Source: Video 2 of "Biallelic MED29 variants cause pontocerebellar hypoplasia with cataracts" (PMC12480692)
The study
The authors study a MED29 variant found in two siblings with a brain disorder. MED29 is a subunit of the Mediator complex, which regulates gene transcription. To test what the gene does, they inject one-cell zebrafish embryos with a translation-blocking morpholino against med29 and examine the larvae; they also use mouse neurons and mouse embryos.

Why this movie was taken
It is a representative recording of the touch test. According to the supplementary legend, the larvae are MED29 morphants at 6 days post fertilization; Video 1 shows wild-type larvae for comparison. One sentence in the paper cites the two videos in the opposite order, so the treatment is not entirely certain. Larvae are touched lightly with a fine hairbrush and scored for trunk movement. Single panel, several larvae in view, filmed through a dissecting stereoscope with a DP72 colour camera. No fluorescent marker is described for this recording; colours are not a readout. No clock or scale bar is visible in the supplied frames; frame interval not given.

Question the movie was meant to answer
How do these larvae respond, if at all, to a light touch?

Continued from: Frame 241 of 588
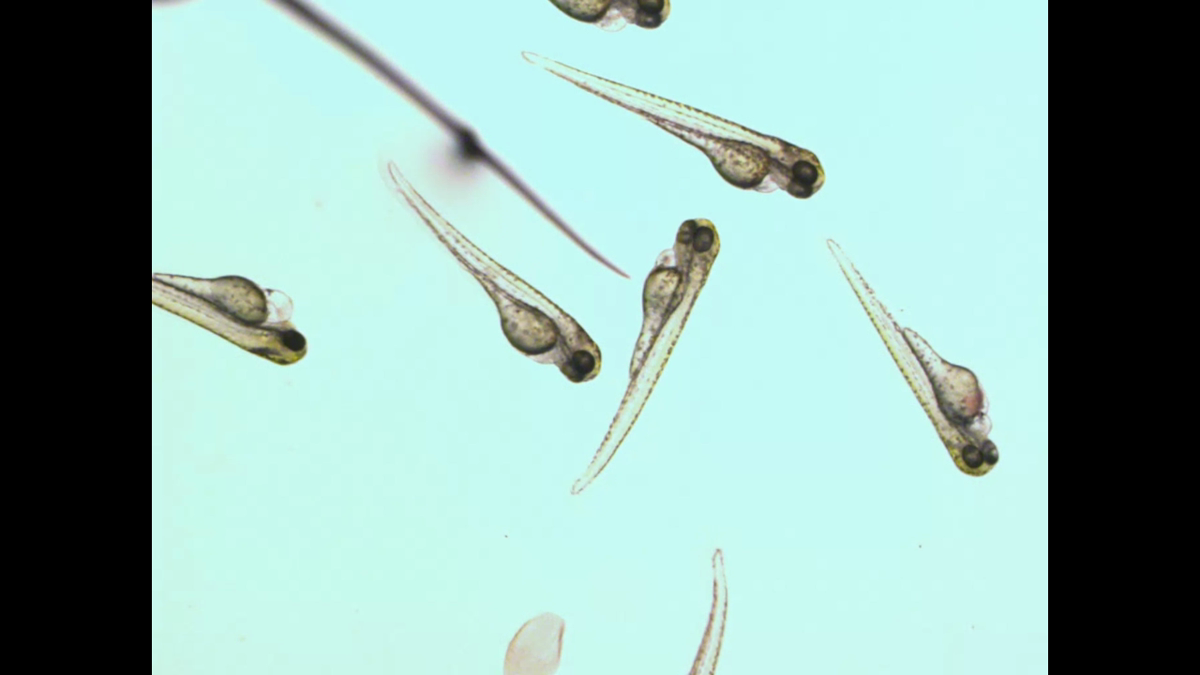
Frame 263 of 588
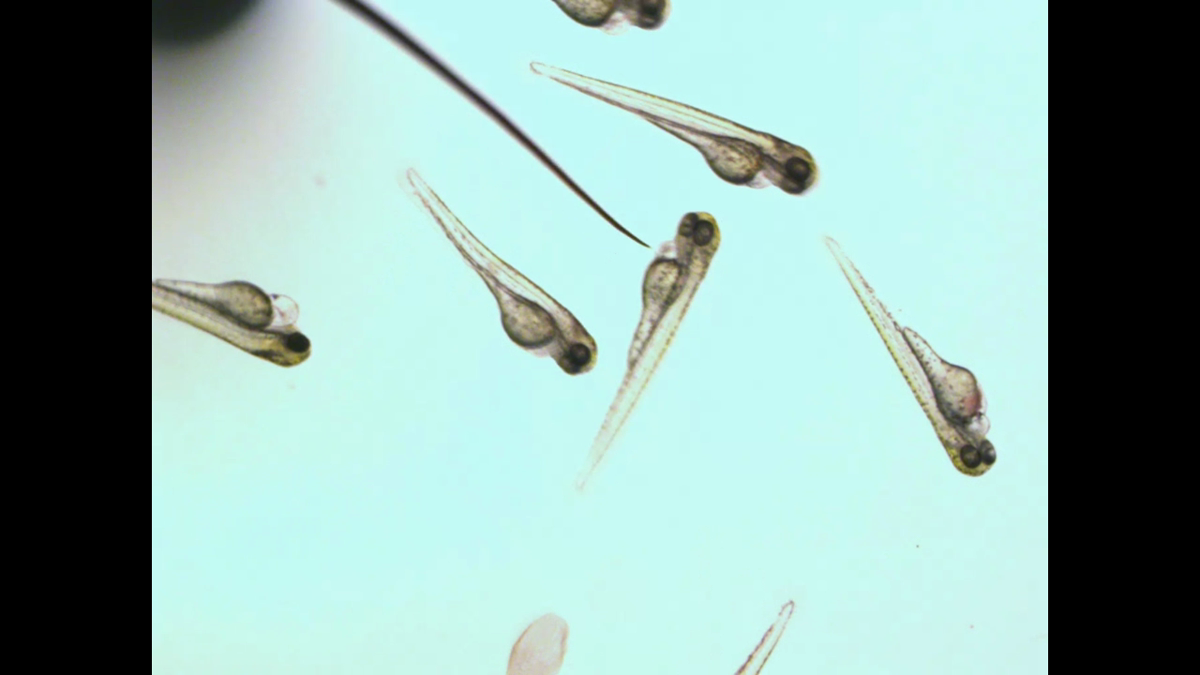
The swimmer finishes its turn. Its visible tail tip moves on until about frame 252, then straightens and stays still; by then the tail points the opposite way from its starting course, so the hidden head has probably swung round. Nearby loose material hardly moves, which favours myotome contraction over a current. The swim thus continued for a dozen or so images after the touch and ended with a turn rather than a quick dash.

The bystander stays quiet as the bristle reaches its throat, probably just touching the skin over the swollen pericardial sac. The tip sharpens into the larva's focal plane and stops at the sac's edge, yet the trunk stays nearly straight, with no C-bend or burst of speed. In zebrafish larvae, stimulation of the head can drive a short-latency C-start through Mauthner or related cells (PMC6449028). Contact here is too recent and uncertain to count as failure.

At the end its tail fades out of focus, and the nearby larvae shift slightly without bending as the brush's thick base approaches. Displaced water, or a changing water surface blurring the view, explains this better than shared muscle activity.

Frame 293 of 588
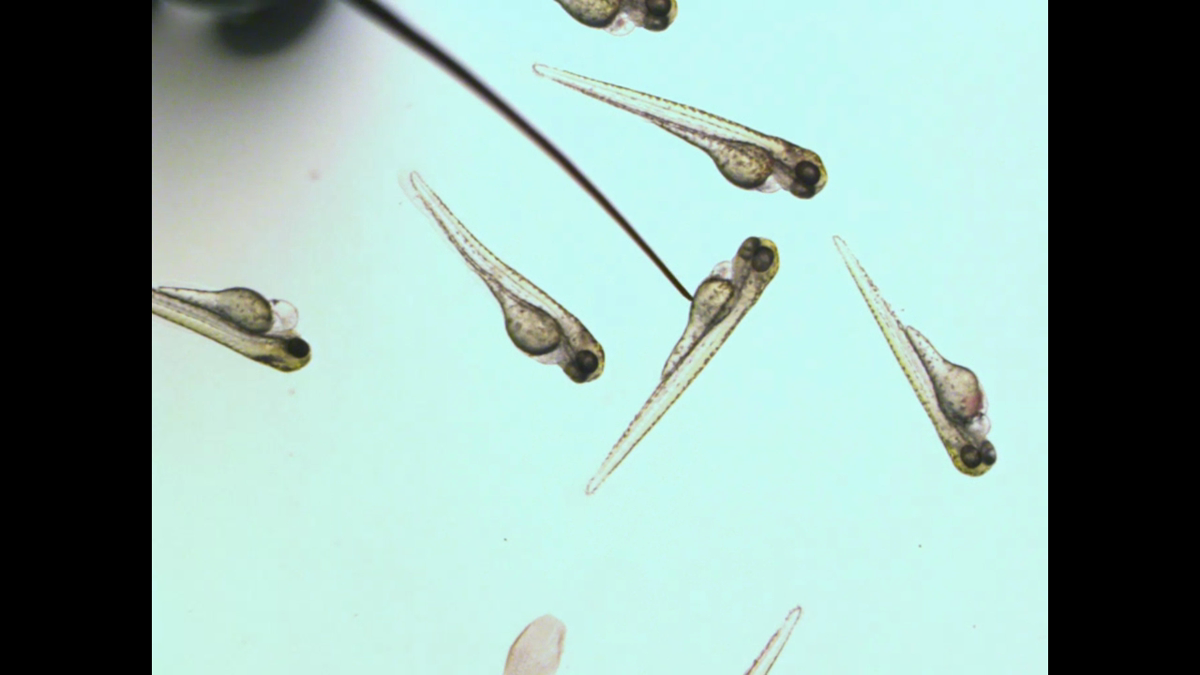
The bystander now takes sustained pressure on its belly side and shows no escape. The bristle tip buckles into a hook beside the pericardial sac, slides to the yolk flank and springs straight there, so skin contact is now much more likely than before. The larva's head and yolk move steadily away from the bristle, in the dorsal direction, while the tail tip stays nearly fixed. This slow pivot of a straight trunk fits pushing, not a myotome-driven C-bend.

This animal has not yet swum by itself, so the failure could lie anywhere from skin to muscle: poor sensitivity over the yolk, weak excitation of reticulospinal neurons, or weak output. Persistence under pressure is not by itself abnormal, because in the wild-type recording larvae are also held and pushed through many images before bursting away. The tail returns to focus without bending, supporting an optical or tilt effect earlier. The neighbours shift only slightly, without swimming bends, and the swimmer's visible tail tip stays at rest.

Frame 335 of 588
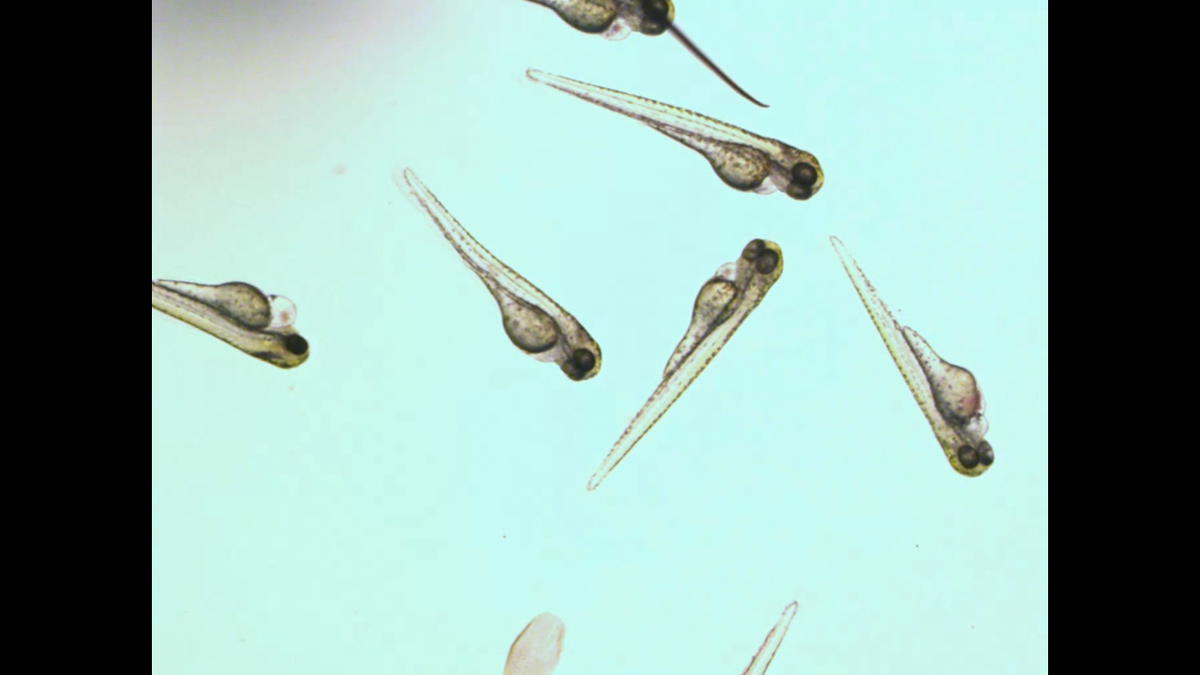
The bystander still gives no escape as the bristle presses its yolk flank again, moves headward beside the pericardial sac and leaves. Its trunk stays straight and it hardly travels, so neither the sustained pressure nor its release brings out a delayed response. Weak sensory drive, a high threshold or weak motor output all remain possible, since it has not been seen to swim.

The larva lying across from its head is tested next. The bristle sweeps over its trunk from belly to back, and its tail swings slightly ventrally, then returns as the bristle comes to rest on its dorsal side. Its head holds place, so pushing or disturbed water followed by elastic recoil explains this better than swimming, though a weak contraction cannot be excluded. The overlap alone does not prove skin contact.

The bristle also overlaps the head of the larva beyond, probably at a different depth, without a visible turn. The other larvae keep their postures. Because one stroked larva did swim earlier, these silences favour a low response probability rather than complete paralysis.

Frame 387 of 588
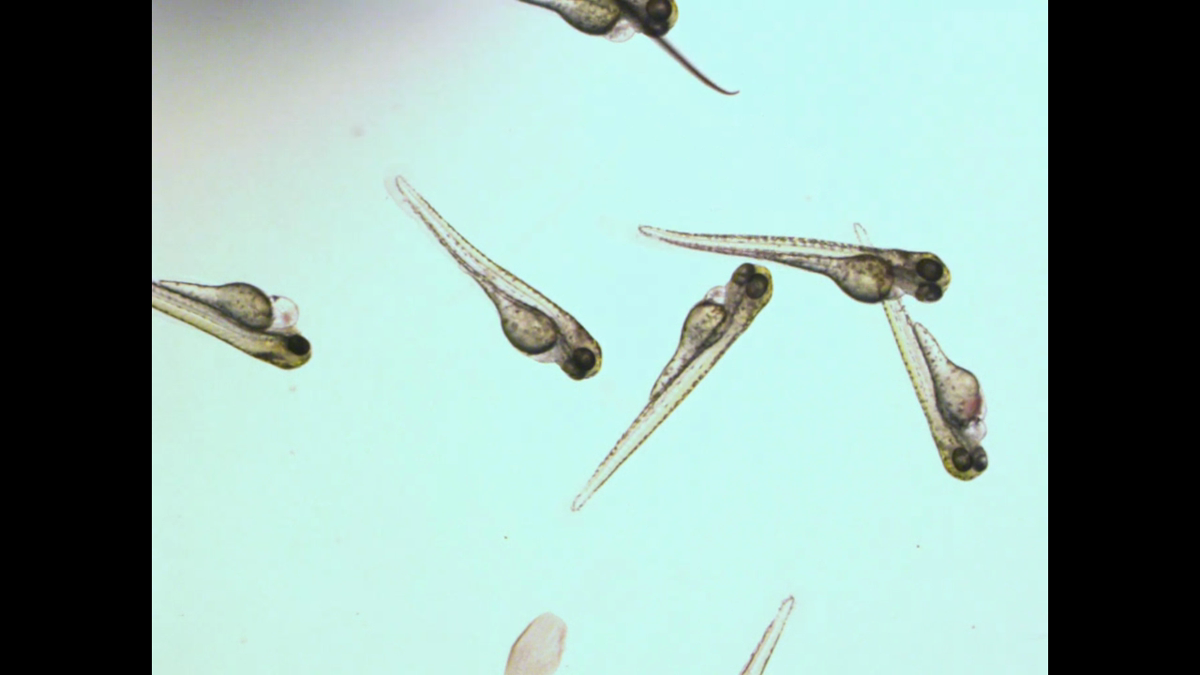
A second larva now escapes: the one lying across from the head of the larva just pressed. It stays straight while the bristle settles on its back above the yolk and buckles into a hook, a sign of firm pressure, and shifts only slightly as pressing continues. Then, at frame 372, its tail curves and blurs, it rolls to separate its eyes in view, and it travels about half a body length. The bristle may have added some ventral shove, but the tail bend and headward travel away from it need myotome contraction.

The output is weak rather than absent. The head gains at most about a third of a body length between images, and the advance then dwindles even though the tail tip is still blurred by movement in the next images, so bending continues but yields little thrust. Weak muscle, poorly recruited motor neurons or drag from yolk and oedema could each cause this. Response after sustained pressure could mean a raised threshold or summation, but wild-type larvae also wait under the bristle before bursting, so this feature is not specific.

The larva lying over whose tail it comes to rest is pushed at the tail, and the bystander slides tailward, unbent, probably through wake or contact. Neither starts its own escape. A graded, slow response now fits better than paralysis.

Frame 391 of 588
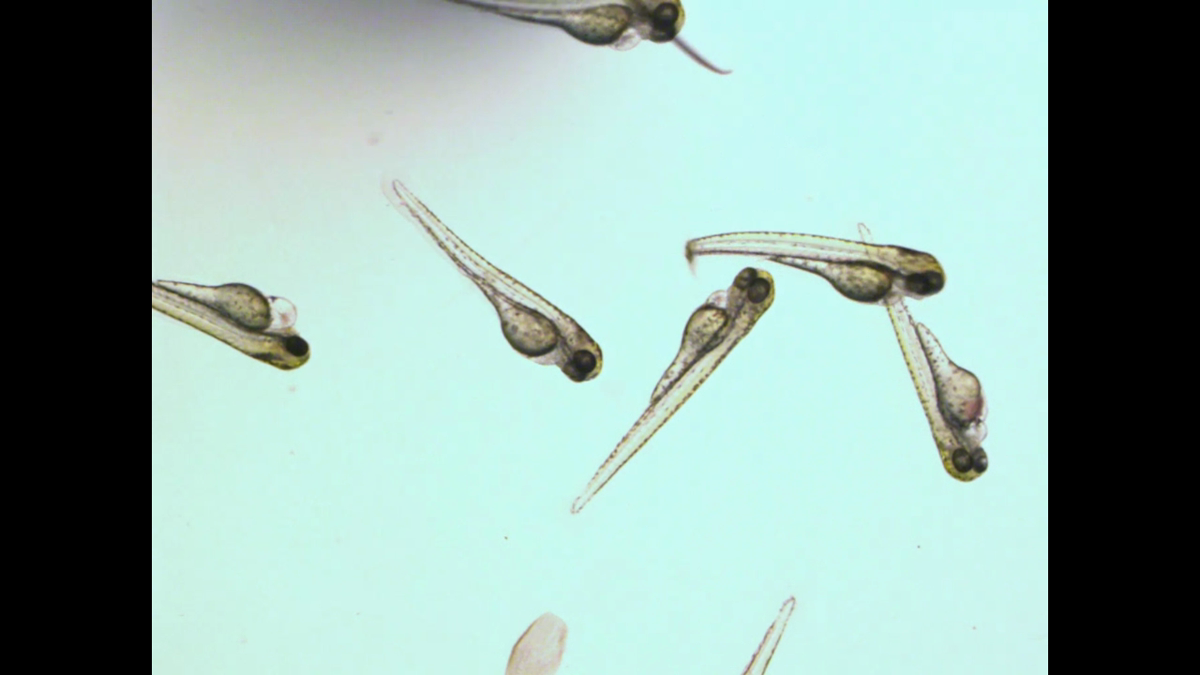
The second responder's motor output has not ended: its tail bends again, although the bristle is now well away from it. The larva rolls back onto its side, so its two eyes overlap in view, while its body appears about a fifth shorter and its tail tip turns ventrally and blurs. Roll alone would not shorten it. In a larva on its side, left-right myotome bending carries the tail toward or away from the viewer, so this foreshortening probably reports a lateral contraction. Its head barely moves, suggesting a tail beat with little thrust or a postural correction; water or contact with its neighbour could contribute. Coming directly after the blurred tail of the preceding images, it reads best as the same swim continuing.

The larva nearest the brush shifts as the bristle withdraws, without visibly bending, probably pushed or carried by water. The others hardly move.

Only one new camera image falls here, so beats faster than the image interval would not be resolved.

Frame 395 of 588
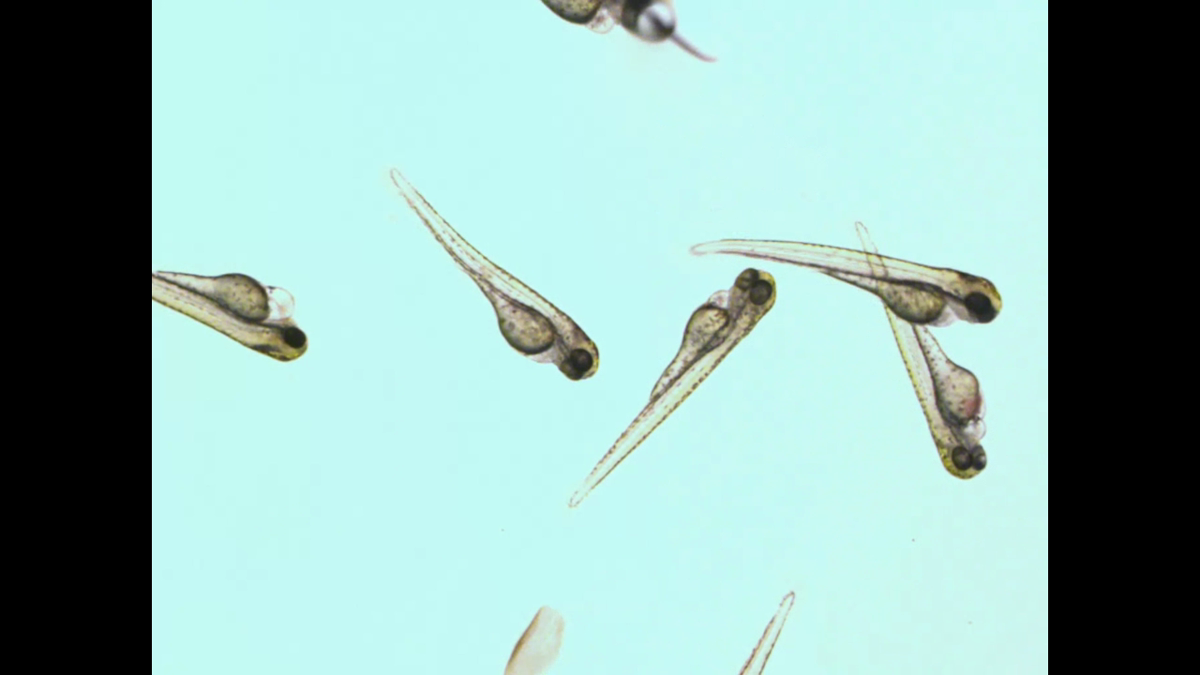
The second responder straightens from its bend and glides a short way headward. Its foreshortened body regains about a fifth of its apparent length, which supports the earlier reading of lateral myotome contraction. Its tail tip stays nearly in place while the head and heavy yolk advance by roughly a fifth of a body length and swing slightly ventrally. Elastic recoil alone should push the light tail back more than the yolk forward, so an active opposite-side contraction probably added thrust, although the tail could also have braced against the dish. I earlier left open a postural correction; a short propulsive beat now fits better. Only one new image falls here, so it cannot yet be said whether the bout is over.

The neighbour beneath it shows no response despite the overlap, and the others shift only slightly with loose specks. The larva nearest the brush moves away unbent as the bristle withdraws, probably dragged by water or the disturbed surface.

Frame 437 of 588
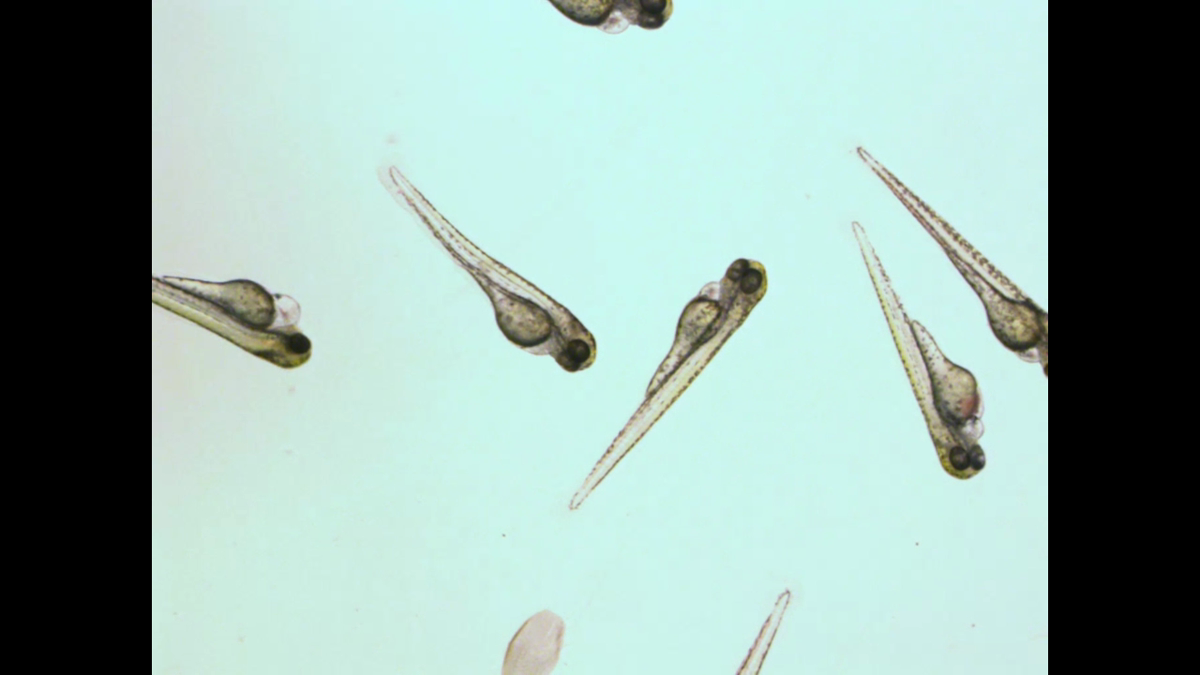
The second responder goes on swimming and turns although the bristle has left. It rolls until both eyes and the dorsal melanophore stripes come into view, swings its body by roughly 40 degrees and advances about a third of a body length, clearing its neighbour's tail. Its tail tip is curved and blurred in several successive images, then straightens at about frame 424 and stays still. The neighbour beneath and the other larvae hardly move, which argues against bulk water flow and favours myotome contraction.

The tail has been bent or blurred in most images since the touch at 372, so this is best read as one long escape rather than a fresh start; contact with the neighbour may have helped to prolong it. Spinal drive therefore persists, but each image adds only a small advance. In wild-type zebrafish, long swimming episodes of a few seconds typify 2-3 days, and short beat-and-glide episodes replace them by 4-5 days (PMC7029186). A long, slow swim would fit immature circuits, but weak muscle or drag would also lower speed, and the time scale here is unknown.

The larva beside the withdrawing bristle shows no escape, although its head now lies partly out of view.

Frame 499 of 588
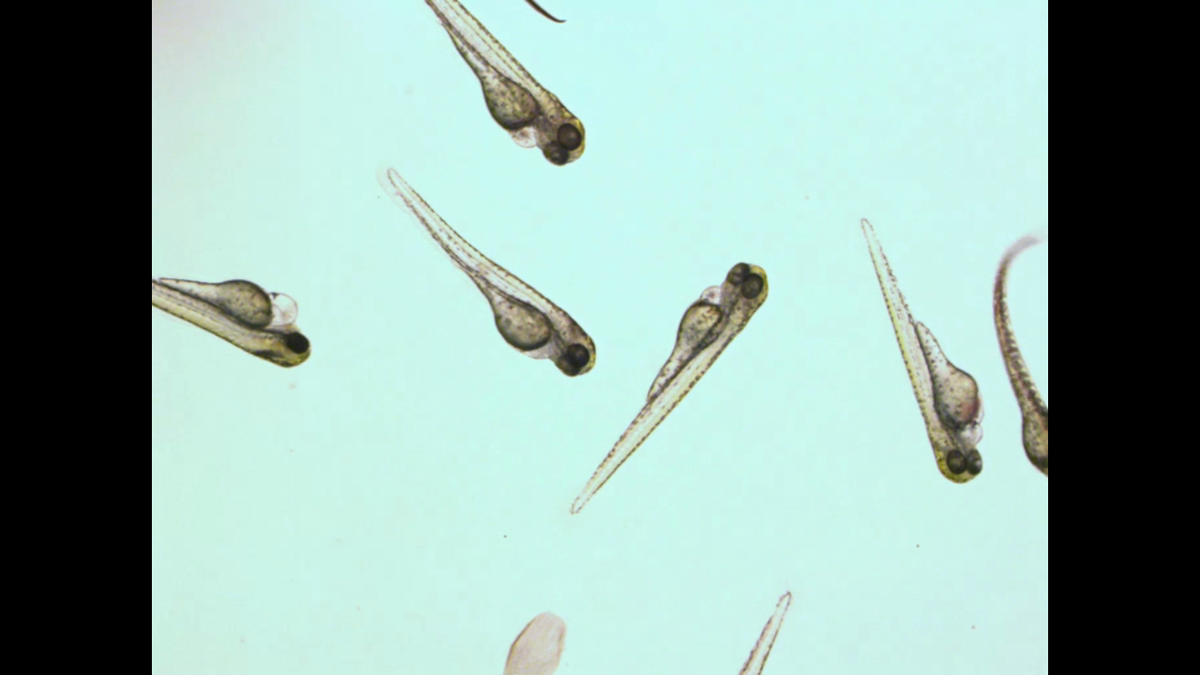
The second responder launches another bout without the brush, showing that its hindbrain and spinal circuits can restart locomotion. It rests until about frame 458, then bends its trunk and tail into a deep curve, turns partly out of view and reverses its bend at least five times in successive images, its tail tip often blurred. These reversals fit alternating myotome contraction on the left and right sides. All this bending moves the visible yolk by only about half a body length, so the rhythm is sustained but the thrust is weak. The larva had already cleared its neighbour, and the bristle lies far away beside another larva, so spontaneous drive or lingering arousal seems likelier than contact, though vibration remains possible.

The larva beside the bristle behaves differently. With the bristle at its back near the yolk, it is carried about half a body length ventrally and tailward and pivots, with a straight trunk, and settles once the bristle lifts away. Moving tailward while unbent fits pushing, with no visible escape. The remaining larvae stay quiet, so responsiveness still varies widely between animals.

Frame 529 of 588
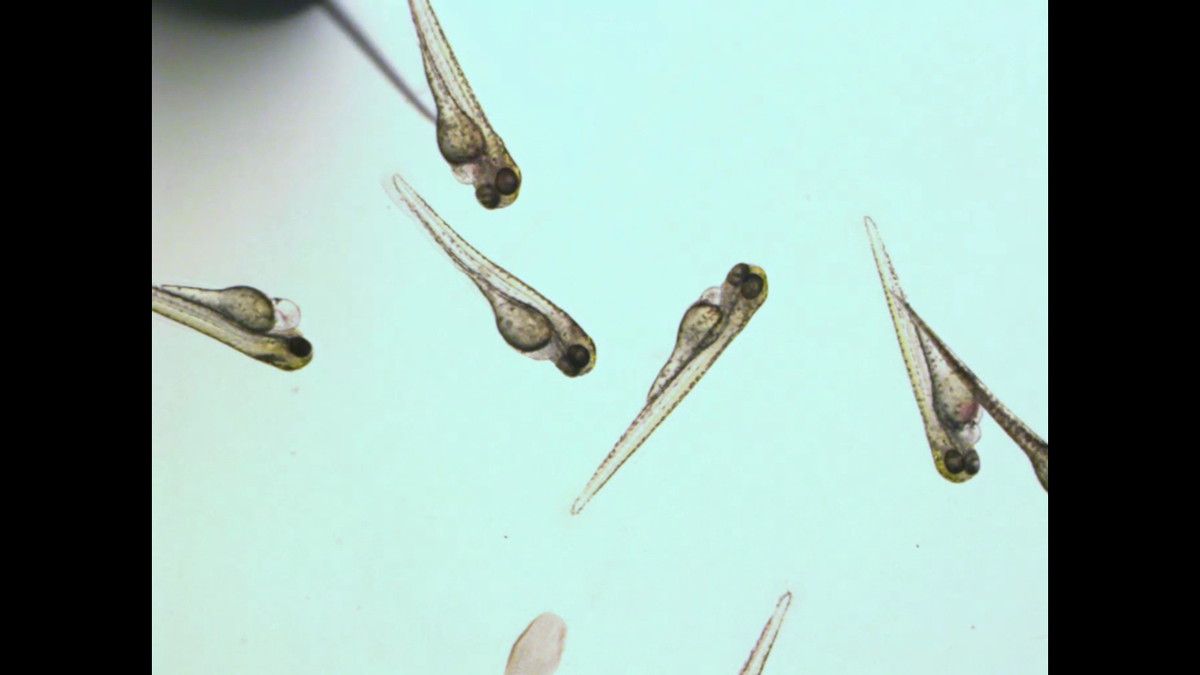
The second responder's bout continues through further reversals and then stops. Its tail bends away from the neighbour, swings to bend toward it with a blurred tip, bends away once more with shallower curvature, and lies straight and sharp across the neighbour's trunk by frame 526. This decline fits waning rhythmic drive to motor neurons. Since its start at about 462 the bout has filled some seventeen successive images, so its spinal circuits do sustain alternating left and right drive; what is lacking is speed, although the head is out of view and travel cannot be measured exactly. The neighbour gives no visible response to the overlapping tail, though skin contact is unproven.

The larva beside the bristle is moved again without an escape. As the bristle crosses its back near the yolk, it slides ventrally and pivots with a straight trunk; the bristle ends beside its yolk on the belly side. Pushing explains this better than myotome contraction. Repeated silence here suggests a higher threshold or weaker output than in the responders. The far larva shifts slightly as a nearby speck drifts, probably with water moved by the brush.

